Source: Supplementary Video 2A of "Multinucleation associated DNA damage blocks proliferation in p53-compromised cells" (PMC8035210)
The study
The authors disturb mitosis in cultured human RPE1 cells (non-transformed, hTERT-immortalised), mainly with the CENP-E inhibitor GSK923295, and follow newborn cells with differently shaped or divided nuclei to compare their DNA damage and cell cycle fate.

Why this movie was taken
It is the DMSO (solvent control) condition of a set of three; the other two show cells after CENP-E inhibition. Cells express mRuby-PCNA (S-phase marker; nuclear foci mark DNA replication) and p21-GFP (p21 is a CDK inhibitor, used here as a G1 marker). DMSO was given for 16 h and washed out, and imaging began 10 h later. Four panels: p21-GFP (top left), mRuby-PCNA (top right), widefield transmitted light (bottom left), merge (bottom right; PCNA red, p21 green). 40x objective; 29 frames; printed clock 00:00 to 14:00 (h:min), about 30 min per frame. The length of the white scale bar is not stated for the movie (25 µm in the related figure).

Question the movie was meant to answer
In control cells, how do the nuclear PCNA signal (level and pattern) and the p21 signal behave over time?

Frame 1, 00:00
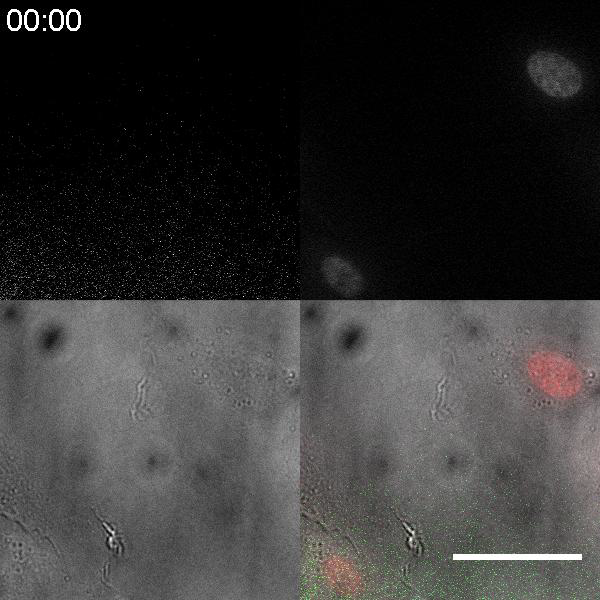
These are two spread, non-transformed RPE1 cells in a sparse field, and the movie follows how each moves between growth and DNA replication when its last division was not disturbed by a CENP-E inhibitor. PCNA is the ring-shaped clamp that holds DNA polymerases on their template. In cycling cells it is known to be diffuse in the nucleus in G1, to gather into foci at replication sites in S phase, to become diffuse again in G2, and to spread through the cell at mitosis. p21 opposes this progress by inhibiting CDKs. It can accumulate in G1, particularly after p53 activation, and is destroyed through CRL4-Cdt2 at the start of S phase (PMC5364389).

Both cells are in interphase, each with a single smooth, oval nucleus that retains mRuby-PCNA. One nucleus is larger and about 1.5 times brighter, so the smaller one is probably earlier in the cycle, although expression level or focus could also explain the difference. PCNA is finely grained with no distinct large foci; G1, G2 or early S with foci too small to resolve all remain possible. Neither nucleus stands out in p21-GFP. Over the smaller one the speckle is no denser than beside it, so it shows no detectable p21 block. The larger one lies where the p21-GFP display is almost black, so a moderate p21 level there could be missed.

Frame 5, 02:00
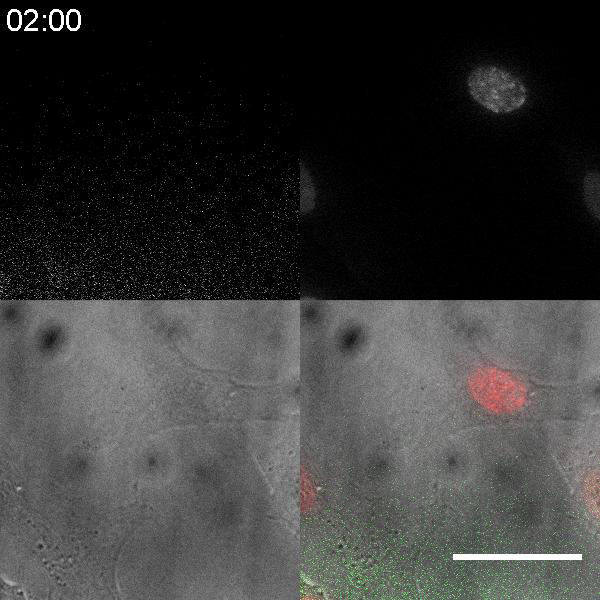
The larger cell is probably in early to mid S phase, with replication sites now large enough to see. Its total nuclear PCNA rises by about a third in two hours and, from about 01:00, breaks up from a fine grain into many bright grains and patches with darker gaps, some of them probably nucleoli. In other RPE1 cells rising PCNA marks S-phase entry (PMC5464964), and the grains fit clamps loaded onto clusters of active forks. Early S becomes the likelier reading of the first frame, and G1 or G2 the less likely. Sharper focus could add to the contrast, so the call rests on whether the pattern persists and coarsens.

No p21-GFP rises in this nucleus, as expected if any p21 is degraded on loaded PCNA, though the display is too dark here to exclude a low level.

The cell also crawls about one nuclear length inward, its cytoplasm stretched out behind it, so it replicates while migrating. The smaller cell leaves the field almost entirely, its stage unresolved. Two dimmer, smoother nuclei enter from opposite sides, both cut off; the one behind the replicating cell carries p21-GFP slightly above its surroundings by 02:00, a first hint of G1 or a pause.

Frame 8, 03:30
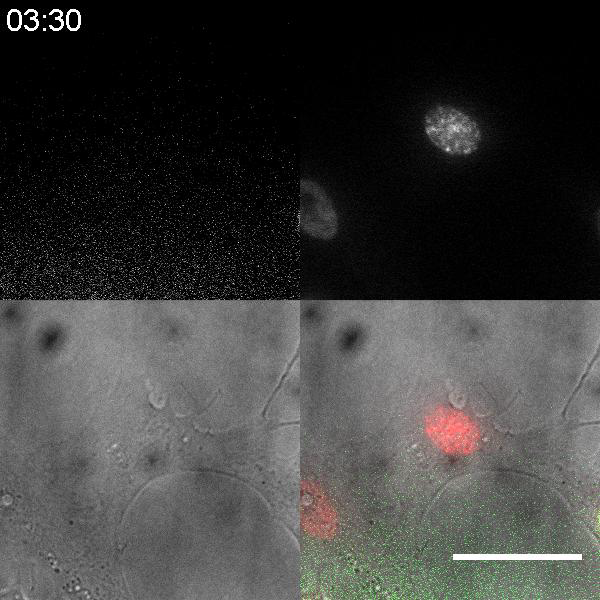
The migrating cell is replicating its DNA: its PCNA clamps now sit in brighter, discrete foci, two of them at the nuclear rim by 03:00, with a dense central cluster by 03:30. The pattern has persisted and coarsened as the nucleus moved, and total PCNA keeps rising, so a focus change alone is an unlikely cause and the S-phase call is firmer. In HeLa cells foci first cluster at nucleoli in mid S and then shift to the nuclear periphery (PMC3447815). Mid S is probable here, though many small foci remain. Still no p21-GFP appears in this nucleus.

The cell behind it does the opposite and is probably accumulating p21. From 02:00 to 03:00 p21-GFP over the visible part of its nucleus climbs from less than twice to about three times the nearby background, while its PCNA stays dim and smooth. That fits G1 or a pause. The nucleus is cut off by the field edge and drifts into a slightly brighter part of the field, so the size of the rise is uncertain.

The cell entering opposite has PCNA without discrete foci and no p21 above its surroundings. Its PCNA is not quite even, so early S cannot be excluded. Its dark gap may be a nucleolus or an indentation by the vesicle-like body lying there.

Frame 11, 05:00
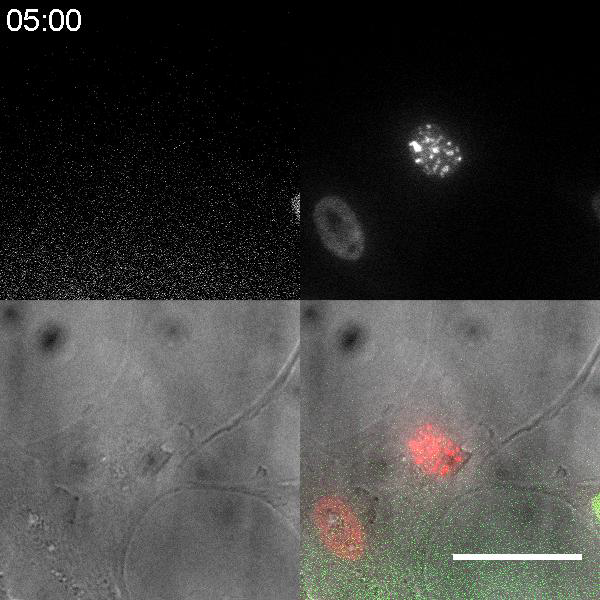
The replicating cell is moving from mid toward late S phase, with its PCNA clamps gathering at fewer, larger sites. The fine grain gives way to bright clusters by 04:00, and by 05:00 to well-separated foci, including one very large one at the nuclear rim, while the nucleoplasm between them darkens. In other mammalian cells this pattern marks late-replicating heterochromatin, where many neighbouring forks share one focus; most early-replicating euchromatin has probably been copied. No p21-GFP rises above background in this nucleus.

The cell behind it briefly leaves and at 05:00 moves slightly back into view, probably the same nucleus, now with clear p21-GFP beside dim PCNA. Less of the nucleus is in the field than at 02:30, yet p21-GFP per area is about twice as bright, more than the general rise in background haze. So p21 has probably kept accumulating, which strengthens the view that the cell is in G1 or paused.

The third cell, now wholly visible, has finely uneven PCNA without discrete foci, and no distinct p21-GFP. Its dark gap travels with the round body inside the nuclear outline, so a nucleolus is now likelier than an indentation. G1, early S or G2 remains open.

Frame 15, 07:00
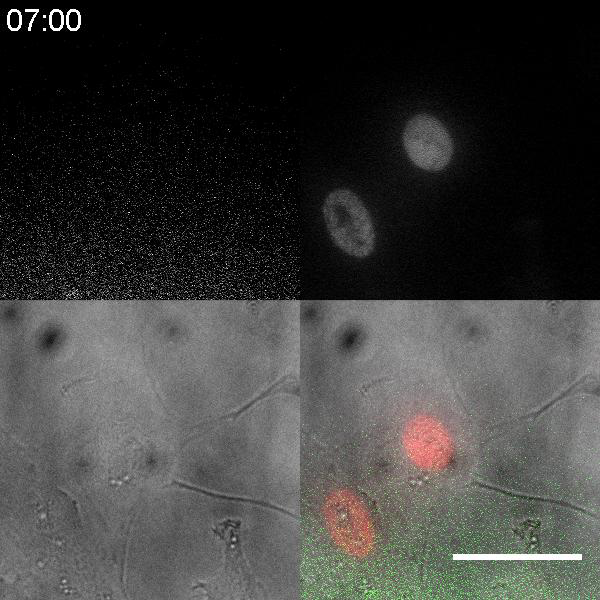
The tracked cell finishes replicating its DNA and passes into G2. At 05:30 its PCNA foci are fewer, though the large one at the rim persists, and the nucleoplasm between them brightens. By 06:00 only a few faint spots remain near the rim, and from 06:30 PCNA is evenly diffuse. As the last forks terminate, clamps are unloaded (in other human cells, by the ATAD5 complex) and rejoin the free nuclear pool. The foci vanish while the nuclear outline stays sharp, so defocus is an unlikely cause. This sequence supports the late-S call at 05:00: visible foci lasted about five hours, a minimum for S phase because its start was not resolved. Total nuclear PCNA, which had risen by about 85% since the first frame, peaks as S phase ends and begins to fall.

No p21-GFP clearly rises after clamp unloading, so this cell shows no detectable p21-linked arrest on entering G2.

The third cell stays without clear foci or distinct p21. Its PCNA grain does not change, but its total PCNA climbs by about a fifth from 05:00 to 07:00. Rising PCNA accompanies S-phase entry in RPE1 (PMC5464964), so early S becomes a possibility. The p21-positive cell has left the field, so its fate is unknown, and from 06:00 a ruffled edge of another cell advances in.

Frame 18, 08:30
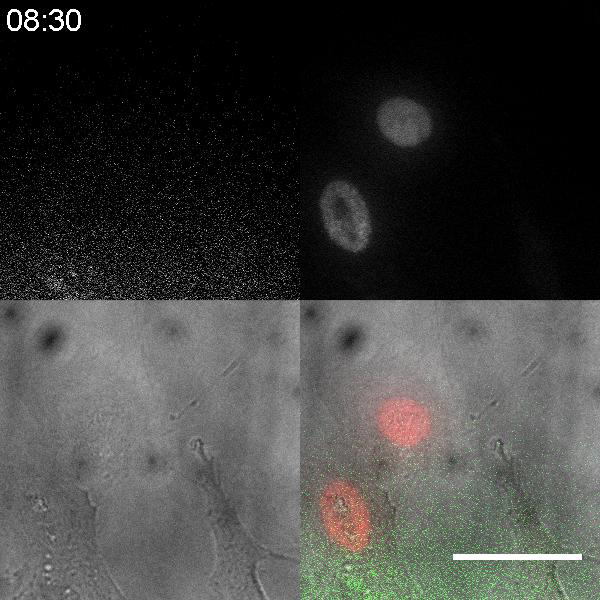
The tracked cell remains in G2, its evenly diffuse PCNA held inside an intact nuclear envelope. At 08:30, about two hours after its last foci disappeared, it shows neither mitotic rounding nor a clear nuclear p21-GFP signal. A faint GFP excess appears over this cell, but it is far weaker than in the p21-positive nucleus and spreads past the nuclear rim, so it could be cytoplasmic autofluorescence as easily as low p21. Its nuclear PCNA keeps falling, by about a fifth since 07:00, as the cell crawls on. The neighbouring nucleus brightens meanwhile, which argues against bleaching alone, although new synthesis there could mask it; turnover, focus or uneven lighting could contribute.

The third cell is probably starting replication. Its PCNA content climbs steadily while its nucleus widens, and its fine mottling persists, brightest toward the rim and around the dark, probably nucleolar, region. Without discrete foci the call stays provisional. The p21-GFP that brightens beside this nucleus overlies granular cytoplasm and no visible PCNA nucleus, so it may be vesicle autofluorescence and is not evidence of nuclear p21.

The neighbour whose ruffled edge came in earlier extends a broad, ruffle-tipped process toward the G2 cell, while thin processes near the G2 cell withdraw, one leaving fragments, probably retraction-fibre remnants.

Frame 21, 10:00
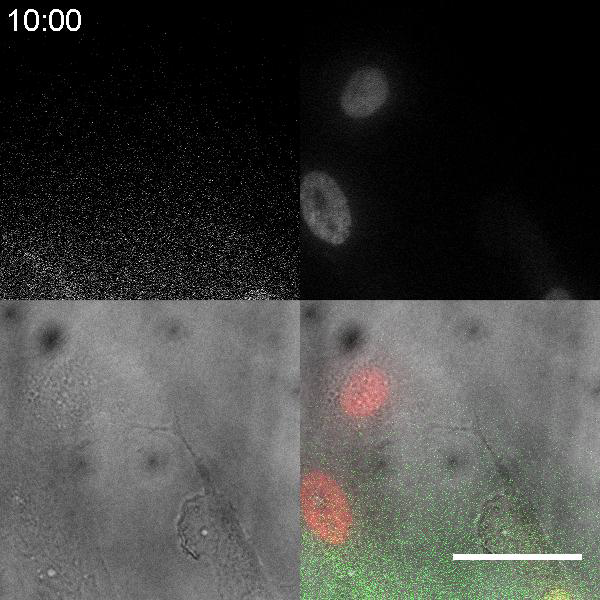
The tracked cell is still in G2, with evenly diffuse PCNA inside an intact nuclear envelope about 3.5 hours after its last foci disappeared. It shows only the same faint, spread-out GFP haze and no distinct nuclear p21, so nothing here points to a p21-linked delay, although the display is dark in this part of the field. Its nuclear PCNA falls further, to about 60% of its level at 06:30, and from 09:00 its nucleus covers a smaller area. By 10:00 granular cytoplasm stands out around it, perhaps because the cell body is thickening before mitotic rounding, although a focus change could do the same.

The third cell is more likely in early S phase, on the strength of its PCNA level: its content is about half as high again at 09:00 as at 05:00, in a larger nucleus. Its mottling persists around the dark, probably nucleolar, region but neither sharpens much nor yields bright discrete foci, and contrast softens slightly by 10:00.

The cell behind the advancing process brings its nucleus to the field's edge at 10:00, where p21-GFP coincides with dim PCNA. It is probably in G1 or paused, yet still migrates, with a thin leading process and a ruffled lamella. It could be the earlier p21-positive cell returning, but its identity cannot be traced.

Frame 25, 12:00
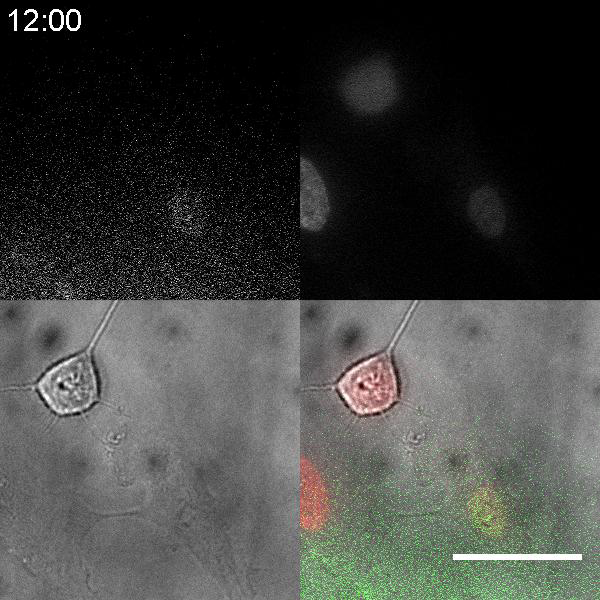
The tracked cell enters mitosis, so its G2 ends in division rather than arrest. By 11:30 it is still attached and PCNA remains confined to the nucleus, but the nucleus covers about a third less area than in early G2 and granular cytoplasm crowds round it, probably the cell thickening as it prepares to round. By 12:00 the cell body has contracted into a thick, sharply outlined form held by two long tethers and finer retraction fibres, and PCNA fills it more dimly, losing the nuclear boundary. The nuclear envelope has therefore probably broken down and released PCNA into the cytoplasm. Dark, irregular bodies near the centre are probably condensed chromosomes; with no clear metaphase plate, prometaphase is likely. G2 lasted about 5 to 6 hours, without distinct p21-GFP.

The p21-positive cell migrates fully into view. Its p21-GFP coincides with dim PCNA lacking foci, strengthening the G1-or-paused reading. Its p21-GFP looks weaker by 12:00, but stays at about twice the local background as the cell crosses into a darker part of the field, so p21 itself probably has not fallen. Its PCNA drops by about a quarter.

The third cell keeps high PCNA and a softer mottling as it leaves the field, so its progress through S phase remains unresolved.

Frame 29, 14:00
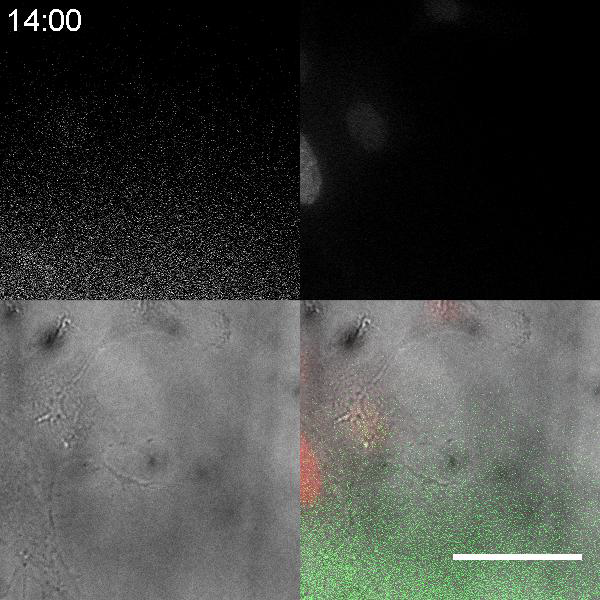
The tracked cell divides in two, completing the path followed from S phase to new daughters. At 12:30 a deep furrow has left two rounded cells joined by a narrow neck, each with one bar-like body, probably condensed chromatin in late anaphase or telophase, and PCNA spread through the cell. No lagging chromatin is visible. Rounding to cleavage therefore took about an hour or less, supporting the mitotic call at 12:00.

By 13:00 both daughters have respread, with PCNA concentrated in one compact nucleus each. Nuclear envelopes have probably re-formed and are reimporting PCNA. The daughters crawl apart and mostly leave the field by 14:00. Neither shows foci or distinct nuclear p21-GFP, but an hour or so is too short, and the display there too dark, to judge their G1 fate.

The p21-positive cell migrates into the vacated space. Its p21-GFP looks weak but stays at about twice the local background, while its focus-free PCNA ends at about half its level at 10:30. Retained p21 with falling PCNA fits a cell staying out of S phase, though uneven lighting could add to the PCNA drop. The third cell keeps bright PCNA, but the sliver still in view is now hardly more textured than the p21-positive nucleus, so its stage stays unresolved.

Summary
These RPE1 cells cycle by loading PCNA clamps at replication forks, unloading them when copying ends, and dividing. p21 can hold a cell out of this sequence by inhibiting CDKs. One cell ran from S phase to division. Its PCNA was finely grained at 00:00, patchy from about 01:00, in discrete foci by 03:30 and in a few large foci, one at the nuclear rim, at 05:00. This order fits replication passing from euchromatin to late heterochromatin. Its nuclear PCNA content rose by about 85% by 05:30. From 06:30 PCNA was diffuse, marking G2, and its content halved by 11:30. By 12:00 the cell had rounded and PCNA had spread through it, so the nuclear envelope had probably broken down. It cleaved by 12:30, and each daughter had one PCNA-filled nucleus by 13:00. It showed no distinct p21. A cell at the field's edge probably accumulated p21 between 01:30 and 05:00. A p21-positive cell, perhaps the same one, kept p21 from 10:00 to 14:00 over dim, focus-free PCNA, probably in G1 or paused. A third gained PCNA without discrete foci and was never securely staged.

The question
The movie answers partly. The PCNA answer is clear for one cell: its nuclear signal brightened and formed foci (01:00–06:00), became diffuse and steadily dimmer (06:30–11:30), spread through the cell at mitosis (12:00–12:30) and returned to the daughter nuclei (13:00). The p21 answer is weaker. p21 stayed undetectable or nearly so in that cell, while p21-positive nuclei had dim PCNA without foci. One of these probably gained p21 (01:30–05:00), though it was cut off by the field's edge; the fading of the other after 11:00 matches its path into a darker part of the field, and p21 stayed near twice the local background. The p21-GFP background is strongly uneven, rises more than threefold during the movie, and is almost black where the tracked cell began and where it divided, so low p21 there could be missed. Few cells were followed.

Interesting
1. p21-positive nuclei also held little PCNA, in an undisturbed control, and one lost about half its PCNA in 3.5 hours. This could be a spontaneous pause: in other unperturbed RPE1 cultures some cells arrest in G1 with high p21 (PMC5364389), and PCNA declines as cells leave the cycle, though more slowly (PMC5464964). Uneven lighting could contribute. Confidence: moderate to low. Test: quantify both signals in many flat-field-corrected cells, staining for phospho-Rb and 53BP1, and repeat after p21 knockout.

2. G2 lasted about 5 to 6 hours, against means of 3.4–4.0 hours across three human lines including RPE1, where G2 varied widely between cells (PMC6423720). Ordinary variability, mild checkpoint signalling or light stress could explain it. A faint GFP excess over the G2 cell spread past the nucleus, so it does not establish low p21. Confidence: moderate for the duration, low for the cause. Test: vary light dose, add a CDK2 activity sensor and EdU pulses, and inhibit ATR or WEE1.

3. The third cell's PCNA content rose by about half from 05:00 to 09:00 while its texture stayed fine and gave no bright foci. It could be late G1 passing into a slow early S phase, with foci too small to resolve. Confidence: low. Test: an EdU pulse, and detergent extraction to see whether PCNA is chromatin-bound.

